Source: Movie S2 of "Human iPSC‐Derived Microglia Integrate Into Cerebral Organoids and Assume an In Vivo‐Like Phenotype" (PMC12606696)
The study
The authors add EGFP-expressing myeloid precursor cells, made from human induced pluripotent stem cells, onto slices of isogenic human cerebral organoids kept at an air-liquid interface. They then examine the shape, behaviour and gene expression of the resulting microglia.

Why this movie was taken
It is part of the basic description of the cells, here after 60 days in the slices; no treatment is mentioned. It is the high-magnification live recording, made on a Nikon Ti inverted microscope at 37 °C and 5% CO2. Single grayscale panel; the signal is presumably EGFP, which marks the added cells only, so the surrounding organoid tissue is not labelled. 61 frames. Scale bar 50 µm. Timing is uncertain: the caption gives one frame every 15 s (about 15 min in total), but the printed clock runs only from 0.054 to 3.294 sec (0.054 s per frame). The two disagree, so do not calculate speeds from the printed clock.

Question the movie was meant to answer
What, if anything, do the cell body and processes of these cells do over time?

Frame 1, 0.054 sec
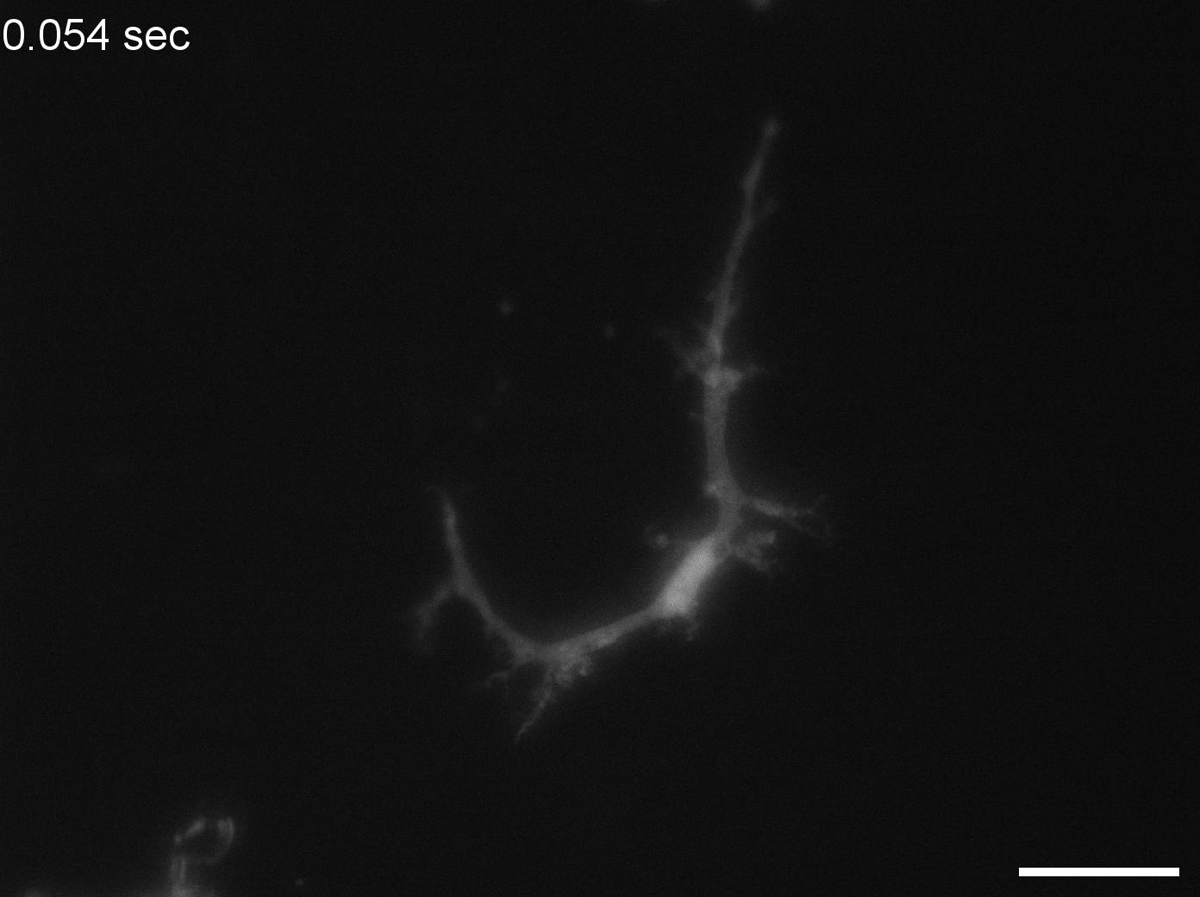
A human microglial cell, derived from iPSCs by way of a myeloid precursor, has settled in the organoid slice for 60 days and taken on a branched shape. Its presumed EGFP fills the cytoplasm, so the thick soma is brightest and thin processes are dim; the neurons and glia around it are present but unlabelled.

In the brain, microglia generally keep the soma in place while actin-driven processes extend and retract, sampling nearby cells and debris. Fine filopodia can do this quickly, whereas thicker, microtubule-containing branches change more slowly. P2Y12 sensing of ATP/ADP can direct processes toward damage, though nothing here reports that signal. The recording asks whether this cell surveys in that way, and whether its soma stays put.

At the outset the cell is strongly polarised: an elongated soma, roughly 25 µm long, gives rise to two main processes from opposite ends, each reaching 100 µm or more. Short side branches, some with frilly, lamellipodium-like edges, cluster at branch points, beside the soma and partway along both trunks. These are probably the motile sites, but one frame cannot show that. The bipolar form could reflect surveillance, migration or constraint by the tissue. A looped process at the field's edge probably belongs to another added cell.

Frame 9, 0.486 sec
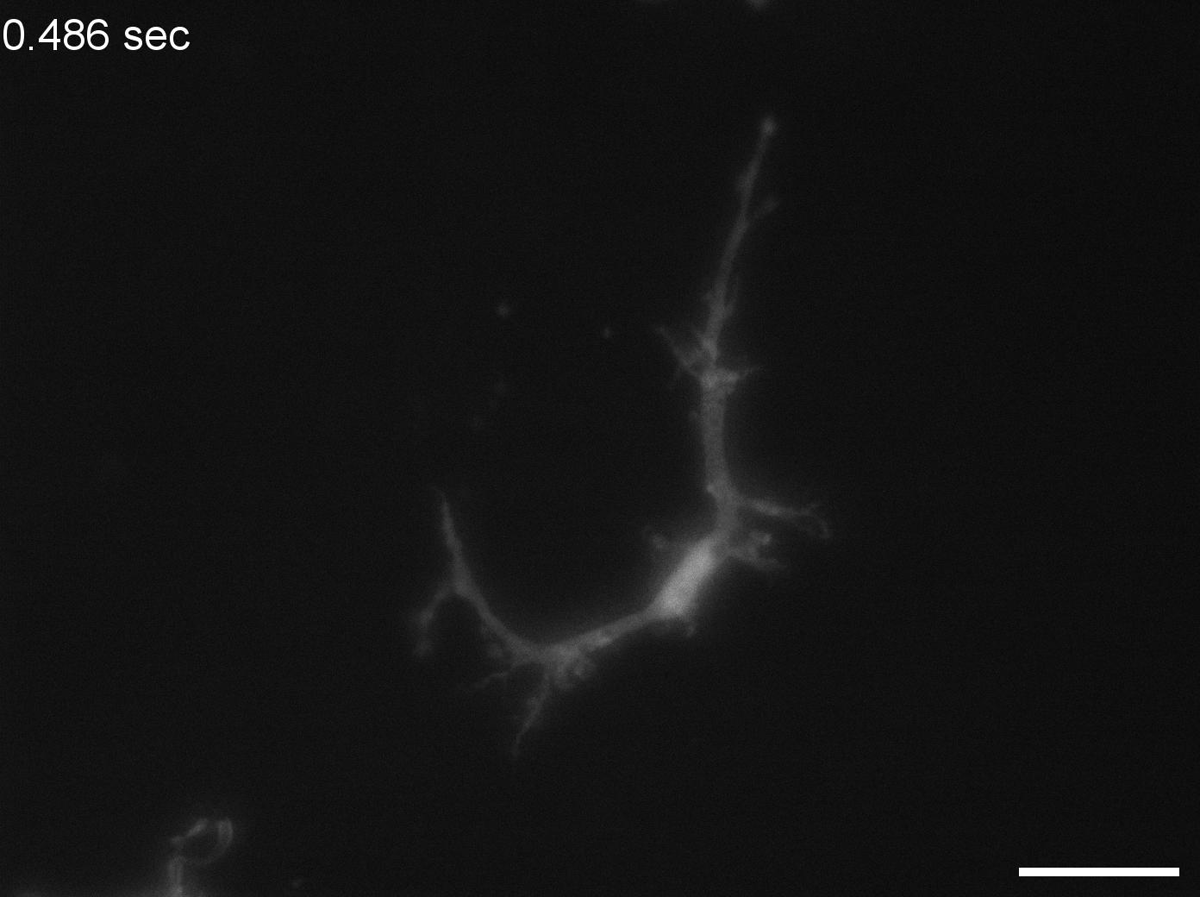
The microglial cell is remodelling its fine side branches while its soma and two main processes hold their shape and place, apart from a slight shift shared with nearby specks. This supports the earlier guess that the short branches are the motile sites. At the bend partway along the process farther from the soma's frilly end, one hair-like protrusion lengthens by about 4 µm and its thicker neighbour by about 3 µm, while the frill beside them, on the side toward the soma, becomes rounder and more compact. On the opposite trunk, a thin protrusion extends from the branch point, and the frill beside the soma resolves into more finger-like projections.

Local actin assembly at some sites and disassembly at others would explain this, with microtubules probably stabilising the trunks; neither is labelled. The scattered, opposing changes fit undirected sampling better than a response to one source. Some tips may simply have moved into focus. By the caption's timing, this took about two minutes.

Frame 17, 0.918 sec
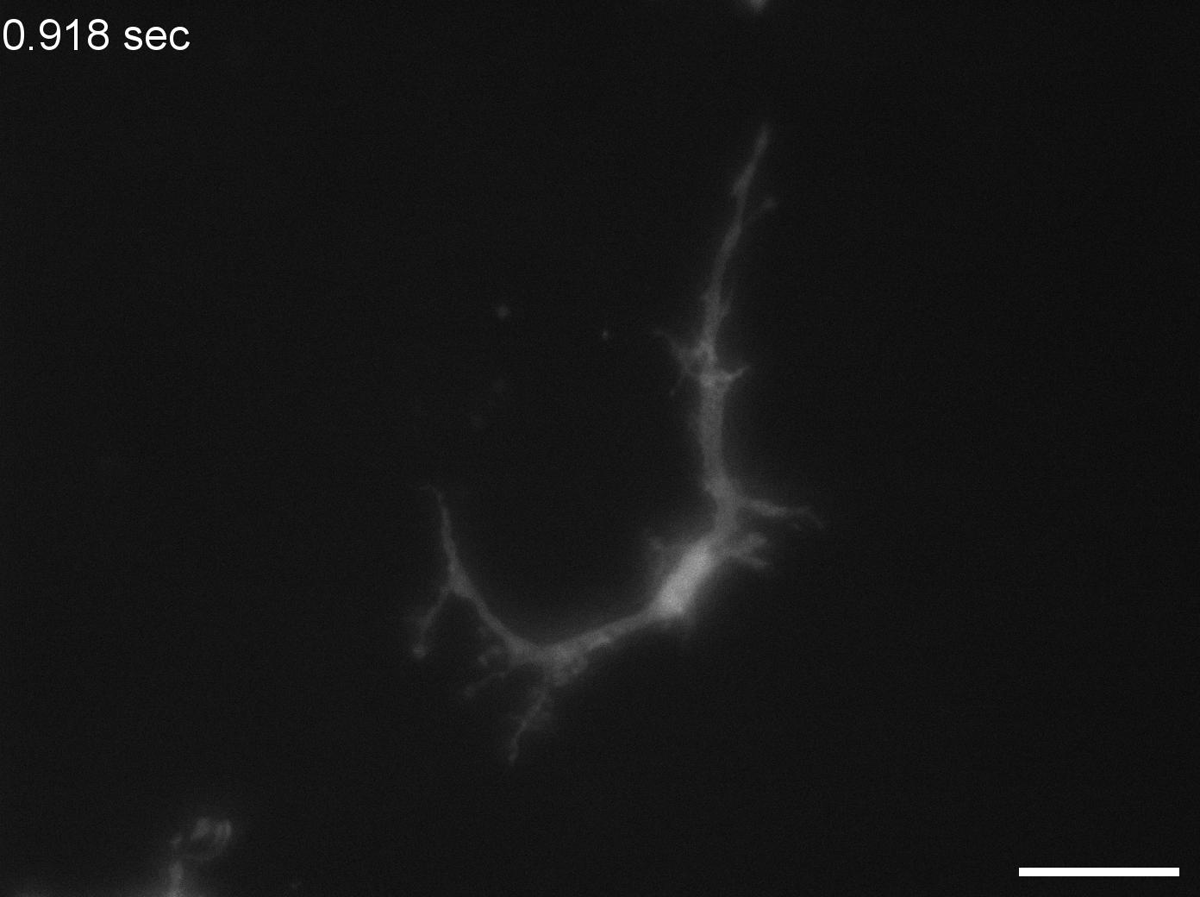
The microglial cell continues its local surveying, with retraction at several tips and the first sheet-like spreading at another, while the soma and both trunks stay anchored. The side branch nearest the soma loses its forked, hooked end and tapers to one thin tip, and the frill below it pulls in by about 5 µm. The spike on one side of that trunk's branch point shortens by about 3 µm, while a fine protrusion becomes visible on the other side, and the trunk's far tip loses its bulb and about 3 µm. On the other trunk, the hair-like protrusion that had lengthened is now faint and beaded, and a nearby forked ending has condensed into a single bulb. The thicker neighbour instead lengthens by about 3 µm and from about 0.7 sec on the clock gains a dim veil along its flank.

Extensions therefore seem to be short-lived probes, probably withdrawn by actin disassembly and myosin pull; beading could also mean that the thin process is tilting out of focus. The veil suggests that branched actin is spreading membrane beside a finger at the same time. The neighbouring cell's loop only narrows slightly and stays open. With gains and losses on both trunks, nothing yet points to a shared attractant or to migration.

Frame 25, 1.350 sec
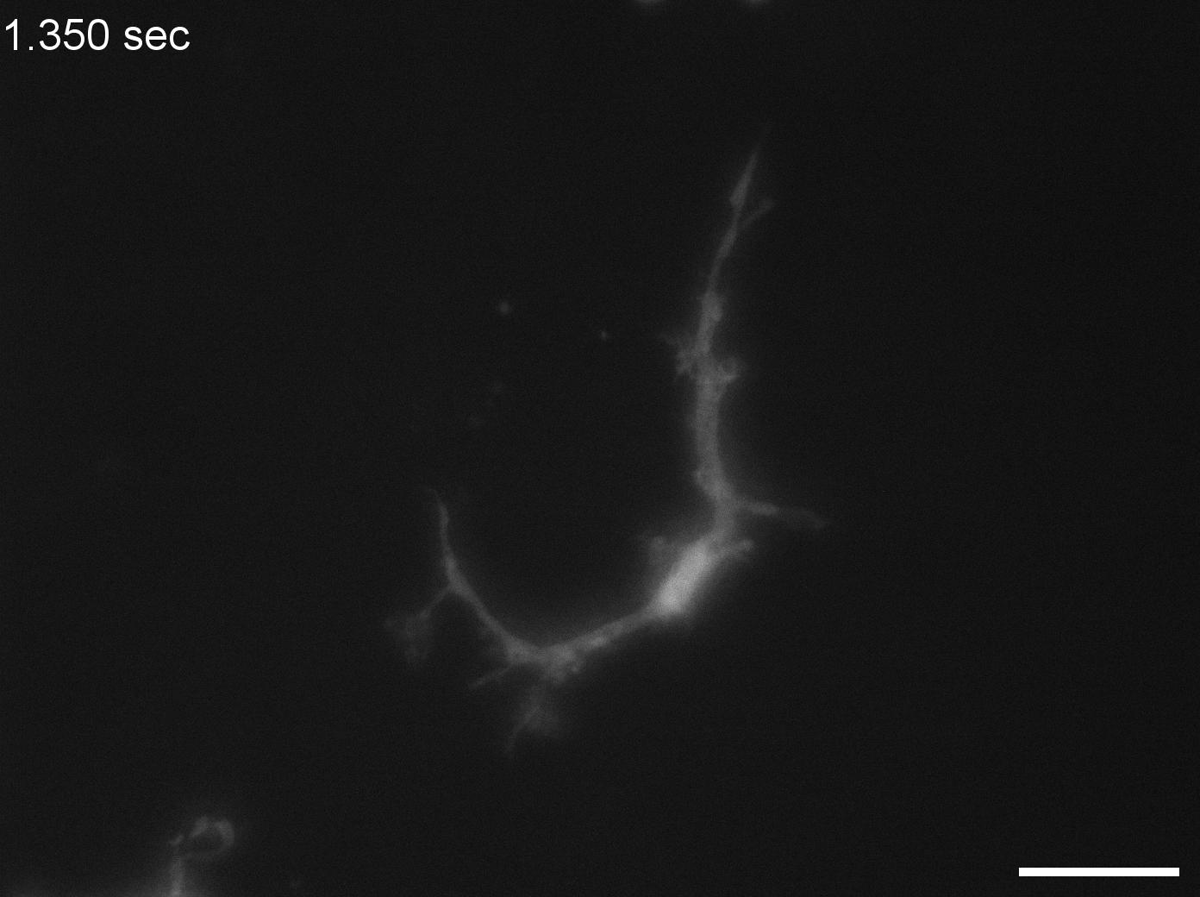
The microglial cell now puts more of its protrusive effort into broad, thin sheets than into fingers, while its soma and both proximal trunks stay anchored. On the process farther from the soma's frilly end, the bulb-tipped branch opens progressively into a dim fan about 10 µm or more across, and the neighbouring thicker branch shortens by about 2 µm as its veil widens. Arp2/3 nucleates branched actin, and in other microglia it is needed for surveillance (PMC12993954), so it probably supports such lamellipodium-like endings, which would contact more surface than a filopodium; some blur may come from the sheets lying out of focus.

Elsewhere the cell pulls in: the fingered frill beside the soma shrinks to a short stub, spikes at the opposite trunk's branch point become rounder, and that trunk's far end thins beyond a small swelling while its clearly visible tip draws back by about 7 µm. The beaded hair-like protrusion is now a straight, continuous thread, so its earlier beading was not clearly withdrawal. The neighbouring cell's loop keeps its form with small changes in thickness. Sampling still looks local and independent.

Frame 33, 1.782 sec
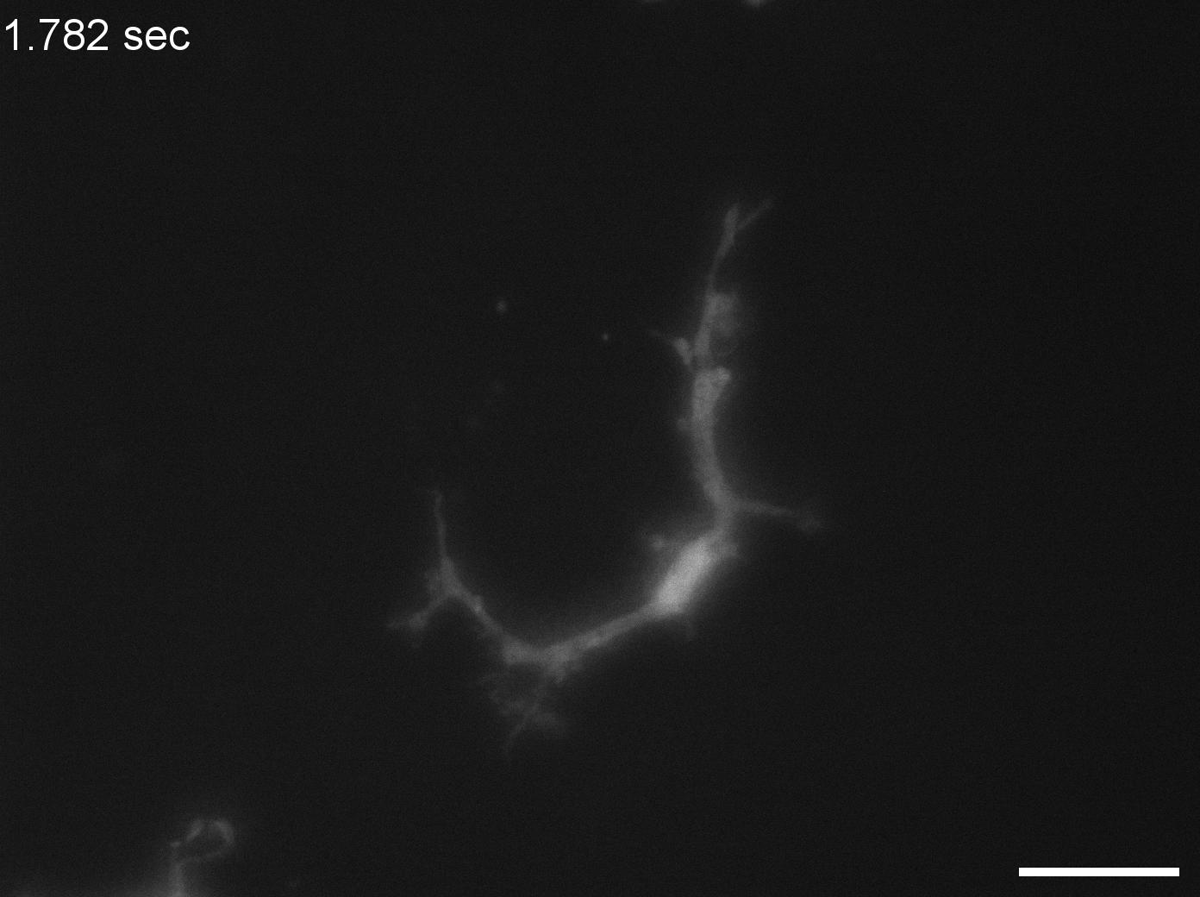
The microglial cell is now redistributing its protrusions along the trunks, withdrawing one trunk tip while opening a new sheet behind it. The thin end beyond the small swelling, which had already narrowed, shortens in steps by roughly 20 µm to about the level of its side fork. The fork stays sharp, so loss of focus is an unlikely explanation. Thus the distal trunk is less fixed than I implied, although the soma and thick proximal parts remain in place.

Late in the interval, a dim veil spreads from a thickening lower on that trunk, while the branch-point spikes reduce to a compact knob with one fine thread. On the opposite process, the fan collapses into a narrow branch as frilly material appears at its base, and the other veil widens toward the hair-like thread, which is no longer distinct. Sheets therefore seem as transient as fingers. Shifting sites of Rac/Arp2/3-driven actin growth, perhaps sharing limited actin and membrane, could explain this; the frames do not show such competition directly.

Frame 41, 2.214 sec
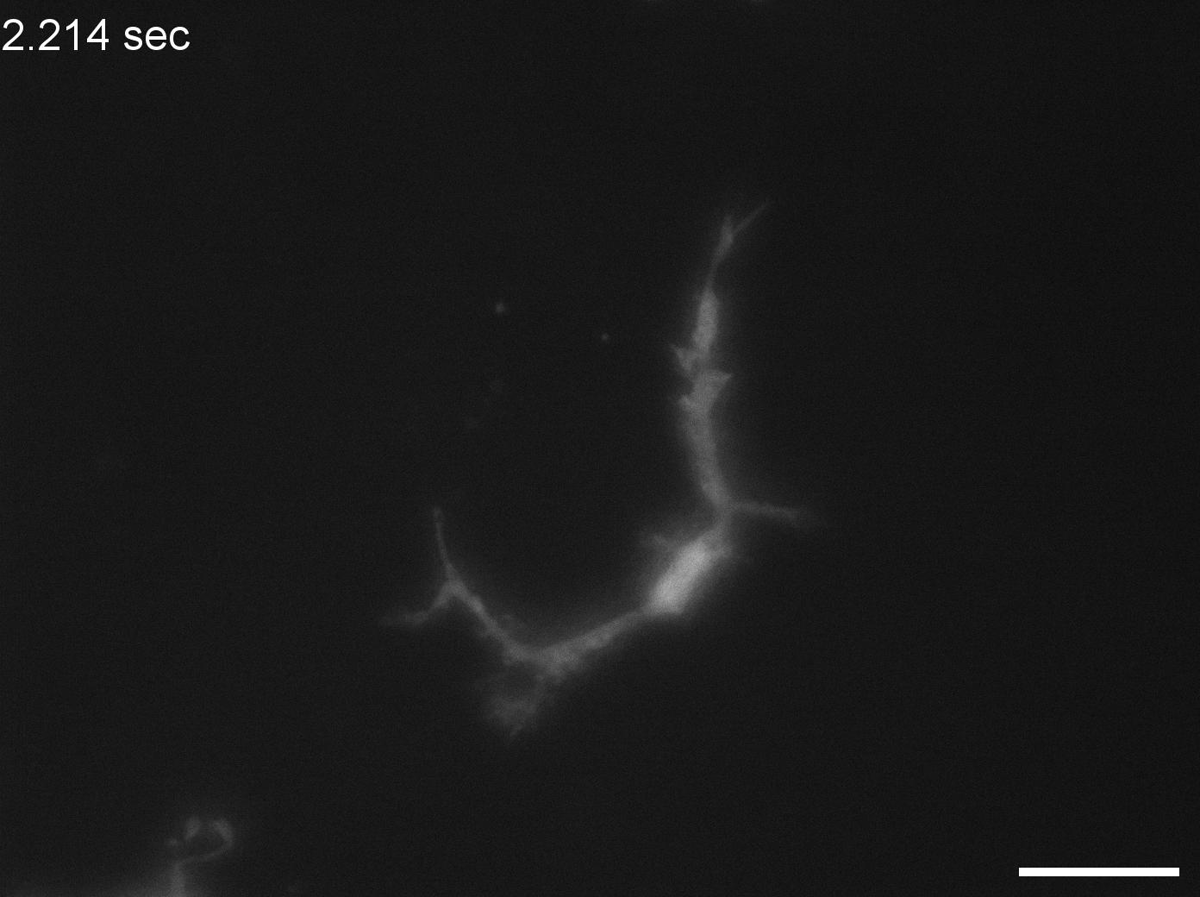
The microglial cell is now folding in some of the sheets it recently opened and putting out pointed projections, while its soma and thick proximal trunks stay in place. The veil on the distal trunk briefly shows a ring-like edge, then narrows steadily into a compact spindle. Just below it, the thickening becomes angular with short points, and the knob's fine thread shortens into a jagged stub.

On the opposite process, the frill at the former fan's base is absorbed over the interval, leaving a clean fork. Its outer branch first shortens by roughly 8 µm to a stub and then extends again as a thin process of about its starting length, whereas its terminal thread loses roughly 5 µm and ends in a small knob. The large veil draws in its long finger and takes on a rounded outline with a dim centre. That could be a ruffle folding into a cup, as in macropinocytosis, or a sheet curving around something unlabelled; no uptake is visible.

Actin disassembly with membrane folding back into the trunk would explain the collapses. A branch that retracts and regrows within about two minutes by the caption's timing, beside a thread that shortens, supports brief, locally controlled sampling.

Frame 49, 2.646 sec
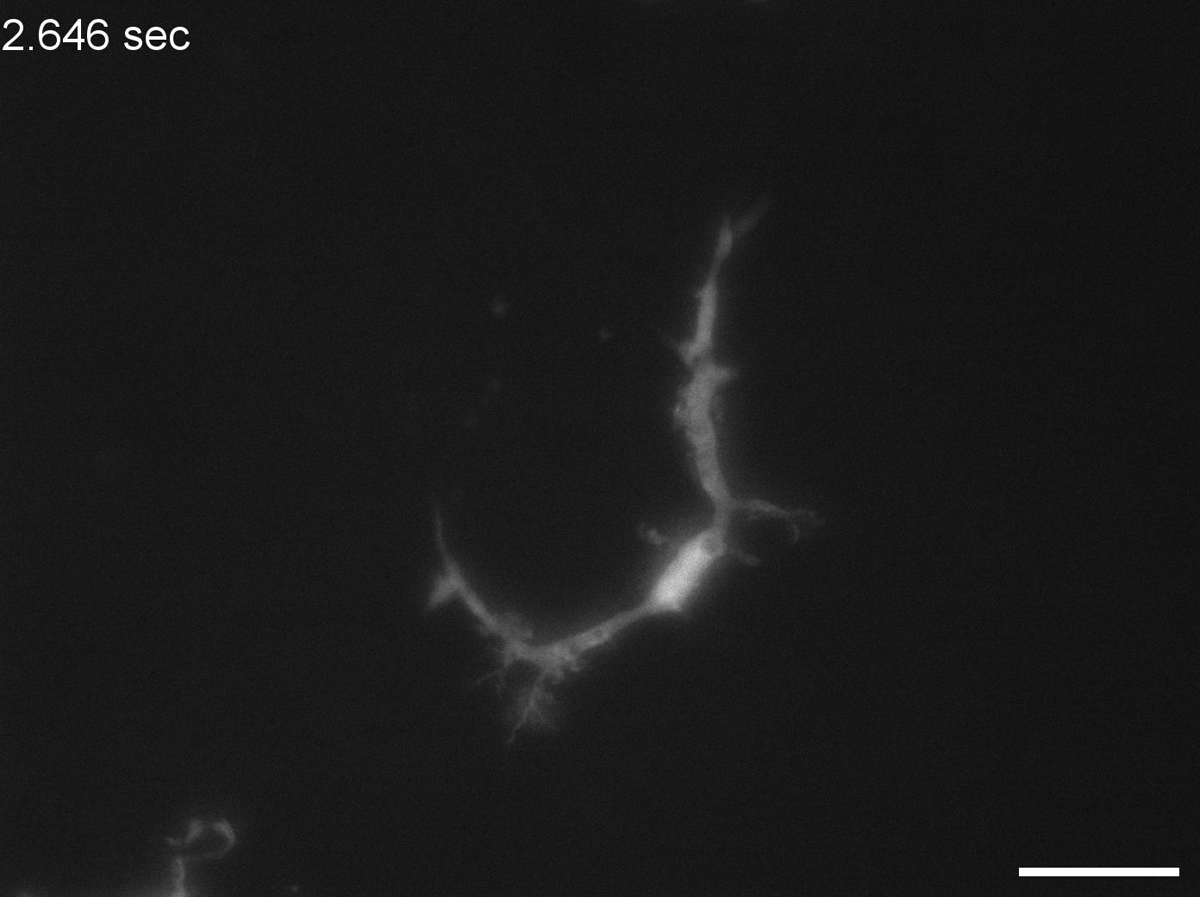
The microglial cell withdraws one probe and reshapes others into branched fingers, while its soma and thick proximal trunks stay anchored. On the trunk farther from the soma's frilly end, the outer side branch of the terminal fork shortens progressively from about 25 µm to a triangular stub. Its partner thread first drops back by roughly 5 µm, then returns to its earlier length, so neighbouring branches behave independently. The large veil keeps its ring outline for most of the interval, then opens into a branched stalk with a thin finger and separate short spikes nearby, which weakens the macropinocytic-cup idea. A small ruffle also forms on the inner side of that trunk's bend.

Beside the soma, the side branch's tip curls and splits into hooked twigs, a short spike becomes visible below it, and the distal spindle looks slimmer.

An abrupt focus shift early in the interval probably revealed some of these fine fingers and sharpened the spindle, so part of what I called sheets may have been unresolved finger clusters. It also makes distinct a round, EGFP-poor spot about 5 µm wide where the soma narrows into the frilly-end trunk. This is probably a vacuole or phagosome, though a fold could look similar, and it need not be new. Formin- or Ena/VASP-driven bundles growing from branched actin could produce the mixture of sheets and fingers. With loss and growth at separate sites, local sampling remains the best reading.

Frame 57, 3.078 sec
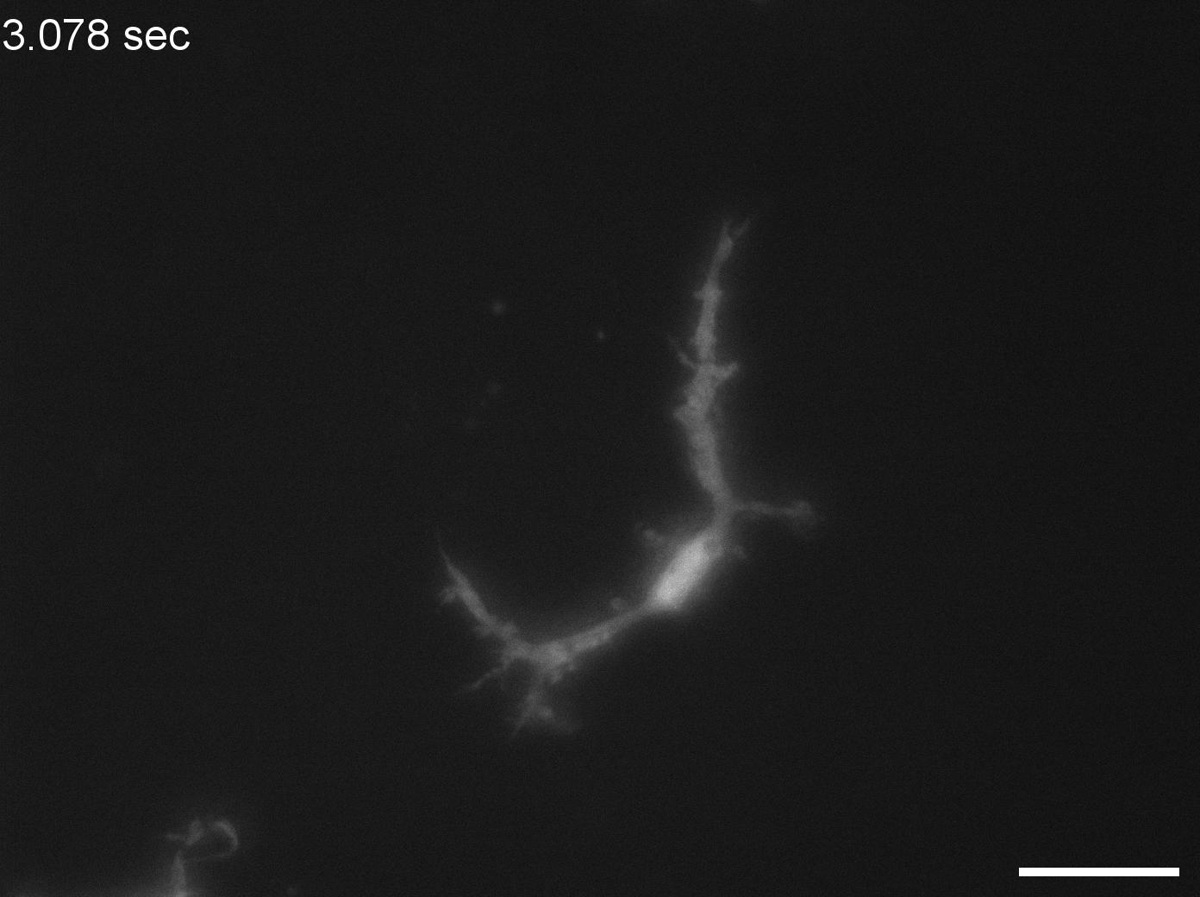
The microglial cell now withdraws several terminal probes while keeping or starting others, and its soma and thick proximal trunks stay in place. On the trunk farther from the soma's frilly end, the terminal thread that had outlasted its partner now shortens by about 9 µm, and the triangular stub beside it shrinks to a small knob, so persistence here was only a matter of minutes by the caption's timing. The branched stalk lower down gains a bright knob on its side but keeps its finger to within about 2 µm, while a neighbouring spike lengthens by about 3 µm. At the very end, a round bud a few micrometres wide appears beside the same trunk's shaft, close to the soma, where nothing was visible one frame before.

Beside the soma, the hooked twigs gather into a bulb-like tip on a stalk that keeps its length, and the short spike below retracts. The opposite trunk's terminal fork shortens and dims, yet a slender finger projects from its mid-shaft. The final frame is slightly out of focus, so fork loss there is less certain than the earlier shortening.

Actin turnover confined to small sites, on stalks probably held by more stable cytoskeleton, would explain this. Retraction on both trunks could reflect a cell-wide dip in protrusion, but the simultaneous growth favours independent local sampling.

